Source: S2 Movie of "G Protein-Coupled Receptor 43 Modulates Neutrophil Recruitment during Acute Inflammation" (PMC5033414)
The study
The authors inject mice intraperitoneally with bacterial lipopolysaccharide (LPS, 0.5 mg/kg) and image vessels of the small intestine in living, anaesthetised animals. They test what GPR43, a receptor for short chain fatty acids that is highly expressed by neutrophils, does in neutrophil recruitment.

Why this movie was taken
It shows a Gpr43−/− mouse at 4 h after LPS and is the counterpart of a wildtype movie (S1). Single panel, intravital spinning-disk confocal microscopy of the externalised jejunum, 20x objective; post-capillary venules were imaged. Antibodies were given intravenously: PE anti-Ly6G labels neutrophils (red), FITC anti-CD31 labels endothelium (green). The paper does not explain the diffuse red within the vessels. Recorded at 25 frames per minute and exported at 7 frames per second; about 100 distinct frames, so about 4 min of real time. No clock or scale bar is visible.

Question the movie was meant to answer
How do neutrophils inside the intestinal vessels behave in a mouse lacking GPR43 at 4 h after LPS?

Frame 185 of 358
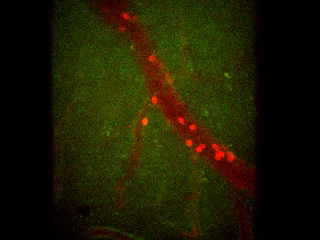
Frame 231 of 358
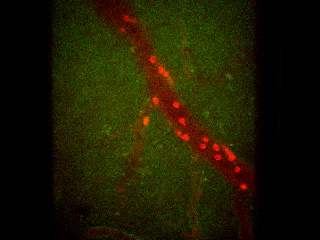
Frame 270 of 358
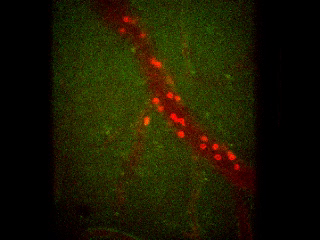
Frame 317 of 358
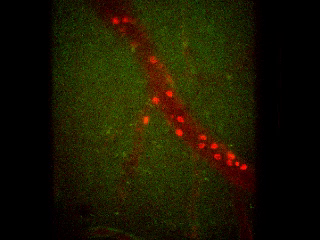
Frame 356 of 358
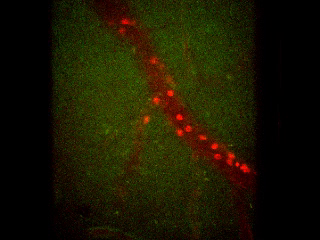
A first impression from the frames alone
Held neutrophil loses its upstream tail as a tiny Ly6G-positive particle appears beside it and drifts downstream. Seen: for much of the movie (clearly about frames 224-305) this neutrophil has a pointed tail on its upstream side. From about frame 315 it rounds into a ring, and a punctum much smaller than a cell appears on its downstream side. By frame 356 the punctum has moved very roughly three cell diameters downstream in about 27 s. Over the same interval the neutrophil, nearly fixed for over 3 min, creeps less than one diameter downstream. Established: adherent and rolling neutrophils under shear pull out membrane tethers and can shed membrane fragments and vesicles. Inference: the tail or a tether may have failed, releasing a Ly6G-bearing fragment and loosening the cell. The order of events fits, but shedding itself was not resolved, and the punctum is near the resolution limit.

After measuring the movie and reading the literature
Tiny neutrophil-marked particle rolls past a held neutrophil
In one inflamed mouse gut vein, a particle about half a neutrophil's apparent width and bearing the neutrophil marker shows up beside one stuck neutrophil as that cell rounds up, then rolls downstream; where the particle came from was not seen.

Neutrophils stuck to a vein wall are pulled by blood flow and can trail a tail or tether. The first reader proposed that one such tail failed in this Gpr43-/- gut venule, releasing a marked fragment and loosening the cell.

The test that would decide between shedding and passing traffic, a visible approach from upstream, found nothing: the gap is empty at the image before the particle appears. That counts against my preferred reading. At 2.4 s per image it does not exclude it.

What is seen is one particle and one cell. The particle is about half a neutrophil's apparent width, near the resolution limit, and moves about 22 pixels, four cell widths, in 34 s. The cell rounds, from an aspect ratio of about 1.7 to about 1.3, while four of four reference cells do not, then slips about 0.6 diameter after tissue shift is removed. Order: shortening from about frames 292-299, particle at 306, slip from 306-310, steepest tail loss at 310-313.

For shedding: the particle starts about 2 pixels from the cell edge, the timing is close, and no approach is seen. Against: it starts on the flank away from the tail tip, the tip is as bright then as two images before, no thread is seen, and fluorescence is not lastingly lost, though that measure is poor.

For passing traffic: one particle on the left wall precedes this cell. Objects can arrive unseen between images: 6 of 25 new tracks here and 14 of 90 in wildtype start abruptly, though detector misses may add to this. Rounding is common, in 7 of 8 long-held cells here and 8 of 10 in wildtype, by a low threshold, yet only this one was matched to a moving particle. In one wildtype event a particle seems to come from upstream, rests beside a held neutrophil and leaves, but the link across one image is inferred, and the flank signal steps up in a single image. The second abrupt particle here also starts near neutrophils, so it favours neither reading.

All seven figures of the source paper were opened; none shows the event, and keyword search of the text finds nothing on it. The nearest paper opened, PMC10897202, already reports Ly6G-positive vesicles rolling along vessel walls in LPS-treated mice.

My judgement: passing or captured particle about 50%, shed by this cell about 35%, other about 15%. Origin, identity and the cause of the slip are untested. What remains new is a gut venule as site, which is of low interest.

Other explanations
(1) The held neutrophil shed the particle from tail or tether and slipped because the anchor failed: about 35%. FOR: first seen about 2 px from the cell outline; shortening from k81-83, punctum k85, slip k85-86; no approach track; tethers can swing to the downstream side in under 100 ms in vitro (PMC4928115). AGAINST: tail tip at k85 as bright as at k83-84; punctum on the opposite flank; no thread; no lasting flux loss (noisy). (2) Lower held neutrophil (180,132), about 10 px upstream, shed it: about 10%; its flux and shape do not change, but a small loss would be missed. (3) Focus or tissue shift: a common 0.5-0.7 px shift at k81-90 explains part of the early shortening at fixed pixels, not the corrected slip, shape change or punctum: under 5%. (4) Noise or compression: excluded for the punctum from k87 on.

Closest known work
Nearest: PMC10897202 (passages read). Spinning-disk imaging in LPS mice; Ly6G+ neutrophil EVs adhere to or slowly roll along cremaster vessel walls, with real-time release in liver sinusoids but not cremaster. Same: marker, LPS, method, slow rolling particles. Differs: tissue; the passages read do not tie one particle to rounding and slip of one held cell. Left as new: only the jejunal venule site, and an unproven coincidence. PMC11031483 (passages read): putative Ly6G+ microparticles attached to or rolling on cremaster endothelium after LPS, PE anti-Ly6G 1A8; release said to be imaged, not shown. PMC4928115 (passages read): tether breaking makes rolling neutrophils jump, 28 of 193 tethers became slings; in vitro. PMC7806483 (passages read): elongated uropods detach as trails, in vitro. PMC10431918 (abstract opening only). The primary ENDS paper was not found by search.

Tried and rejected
Mass balance: noisy, saturated, recovering; uninformative. Fixed-pixel tail brightness alone: confounded by a common shift. Tracing the punctum before k85: nothing above noise. Neighbour flux at the second abrupt punctum: no clear drop in 3 of 3 neighbours, but crowded, so not decisive. My earlier argument that this second punctum shows arrival without local birth is withdrawn. Wildtype link across k87: left flank not raised at k87 (52 against 48-51), so the link stays inferred. First run of the held-cell test failed with a script error, repeated in a check. Green signal at the punctum is not distinct; no platelet marker. Passing neutrophil as trigger: contact at k73-75, about 24 s too early. The spot search missed k85-86 and half of the early particle, so particle counts are lower bounds.

